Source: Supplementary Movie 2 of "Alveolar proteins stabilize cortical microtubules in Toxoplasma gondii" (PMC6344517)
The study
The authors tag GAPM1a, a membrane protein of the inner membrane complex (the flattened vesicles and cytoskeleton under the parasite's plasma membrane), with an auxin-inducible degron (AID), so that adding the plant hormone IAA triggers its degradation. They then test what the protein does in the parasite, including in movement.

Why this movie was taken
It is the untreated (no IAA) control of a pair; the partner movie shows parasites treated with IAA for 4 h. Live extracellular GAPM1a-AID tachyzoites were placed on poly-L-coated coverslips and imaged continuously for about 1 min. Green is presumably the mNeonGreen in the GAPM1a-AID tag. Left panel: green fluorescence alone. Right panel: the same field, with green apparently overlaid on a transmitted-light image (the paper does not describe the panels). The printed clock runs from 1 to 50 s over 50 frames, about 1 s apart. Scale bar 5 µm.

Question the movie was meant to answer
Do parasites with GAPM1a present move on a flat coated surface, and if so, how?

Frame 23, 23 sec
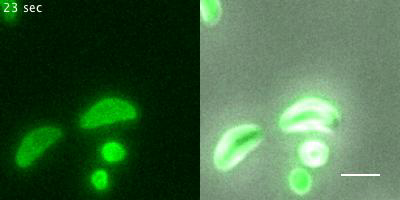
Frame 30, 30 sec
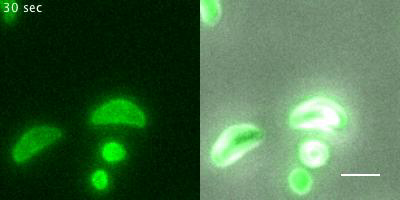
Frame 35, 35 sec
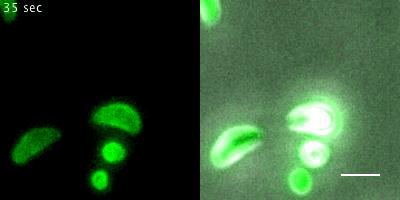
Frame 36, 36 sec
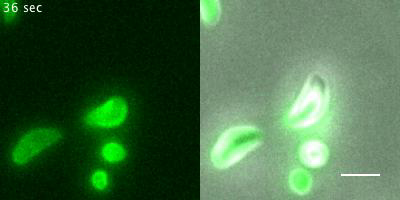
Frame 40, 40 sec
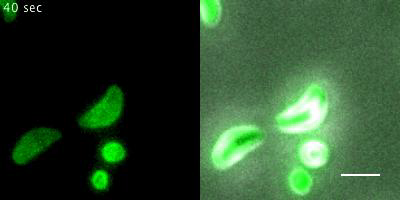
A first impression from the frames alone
Roll and flip cycle keeps running while forward travel is blocked, then thrust returns. Seen: the rear stays within about 1-1.5 µm while the front repeatedly lifts, swings anticlockwise and sweeps back clockwise every 2-5 s; end-first travel resumes at 47-49 s. Established: helical gliding alternates a clockwise arc and half-roll with a lift and flip, while twirling cells stay upright and keep turning one way. Inference: thrust and torque can be uncoupled reversibly within one cell, in a state that looks like neither ordinary helical gliding nor twirling. Slow release of rear adhesins is one cause; a sticky patch of coating or a local change in actin flow direction is another.

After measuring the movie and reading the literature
A tail-anchored Toxoplasma turns, slows, then glides off
In one film, one untreated Toxoplasma parasite kept its tail in place for about 20 seconds while its body turned over and swung round every 2-5 seconds, slowed, and then glided away; this resembles known tail-anchored movement and does not show a new way of moving.

What cannot be tested comes first: adhesion, force and actin were not imaged, there is one event in one cell, and the paper has no second untreated 2D gliding movie. The cause of this stall is therefore open.

The event itself is real. A gliding Toxoplasma bumps into a resting parasite and then a rounded one (frames 14-20) and makes no headway for over 20 s. In frames 23-40 its rear stays within 0.69 µm rms (range 2.2 x 1.1 µm) while its front ranges over 5.1 x 7.6 µm; the same tracker then moves the rear 4.8 µm in frames 46-50. Stationary neighbours exclude drift.

Within the stall, five times, the body sweeps clockwise along the glass, looks short and usually bright as a raised cell would, and lands again near its starting bearing. As it sweeps, its convex flank moves from one side to the other (rank correlation with bearing -0.72 in 19 green frames; -0.88 in 10 lying frames). Roll, lift and return are thus plausibly phases of one rotation around a fixed tail. From frame 40 to 46 the bearing holds near 40-53 degrees, yet the roll creeps on, and the cell slides away as that slow roll completes. The cycle slows before travel resumes.

Several measurements limit this. The tip path encloses clockwise area for every centre tried, but the number of turns depends on the centre (4.4 about the mean, -0.3 and 1.2 with diagonal shifts), so one-way circulation is likely, not proved. The roll pattern also appears during the final glide, so it cannot separate tilted twirling from a helical cycle that fails to advance. The body reaches the rounded parasite in 2 of 5 raised phases and nearly does in frame 38, so neighbours may contribute; in the other phases the nearest green gap is 1.2-1.6 µm.

The reader's inference holds in part: rotation without travel, followed by travel, was seen once. That it looks like neither helical gliding nor twirling is not supported. Both modes share this rotation, and an earlier paper suggests twirling may be a corkscrew attempted by a posterior-tethered cell. Mode switching in one tachyzoite has been filmed, ROM4 suppression makes parasites twirl, and Plasmodium TRAP-cleavage mutants stick at the posterior and then advance.

The source paper mentions only displacement differences for these movies, counts trails in Fig. 3a and shows 3D tracks in Fig. 5f-g. Movie 3 gives no clear repeat. Verdict: a real single event, a new case of a known kind.

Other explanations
1) Contact with neighbours sets or maintains the stall: about 35% as a contributor. For: collision with a resting parasite then the round one (frames 14-20); green mask reaches the round parasite's masked edge in frames 31 and 39, i.e. 2 of 5 raised phases in 23-40, and also in frame 21 before them, and is 4 px (0.5 µm) away in frame 38. Against: nearest green gap 9-12 px (1.2-1.6 µm) in the other phases; the resting parasite is 21-41 px (2.8-5.4 µm) away throughout 23-40; the path taken at 47-50 looks open. A thin tether or contact in the sub-second gaps is not excluded.
2) Local sticky coating or slow adhesin release: about 50% as the cause of the anchor, compatible with the best explanation; untested.
3) Pendulum or patch gliding through local actin-flow reversal: about 10%. Against: fixed rear, raised return phase, roll changing with bearing, enclosed tip path. F-actin was not imaged and the turn count is not robust.
4) Drift, focus or display artefact: under 2%; stationary parasites are the control.

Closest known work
Nearest: PMC3906025 (passages read). Same: defines twirling and helical gliding and says clockwise twirling 'could reflect a parasite that is attempting to move up and away from the substrate in a left-handed corkscrew trajectory, but is tethered to the surface by its posterior end'. Left as new: one cell passing from tail-anchored turning to gliding, followed by frame.
PMC11631758 (passages read): video of one tachyzoite going from patch/pendulum to helical gliding to twirling. Same: mode switching within a cell. Differs: minutes before helical gliding, then twirling after gliding.
PMC2858701 (passages read): ROM4 suppression reduces adhesin release and most parasites twirl on their posterior ends. Differs: mutant.
PMC3406075 (passages read): Plasmodium TRAP-cleavage mutants 'appeared stuck at their posterior end, eventually disengaging and moving forward'. Differs: species and mutant.
PMC5242020 (passages read): motor-mutant gliding kinetics; no matching stall in the passages read.

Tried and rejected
My first statement that one-way circulation was shown by 25 of 27 steps and 4.4 turns is narrowed: diagonal 8 px shifts of the centre give -0.3 and 1.2 turns. My statement that the cycle stopped at frame 40 is withdrawn: roll continued slowly. A shuffle of time points gave p = 0.0014 for the turn count at the mean centre, but it tests order only and not a pendulum, so it is not used as support.
Automatic end-finding fails in upright transmitted images; seven such time points were left out of the a check orbit. Transmitted gaps are unreliable (merged halos). Movie 3 rear statistics were not taken. First script failed on import. Searches for traction-force work on helical gliding returned nothing relevant; that literature is not excluded. PMC11934331: keyword search, no match.

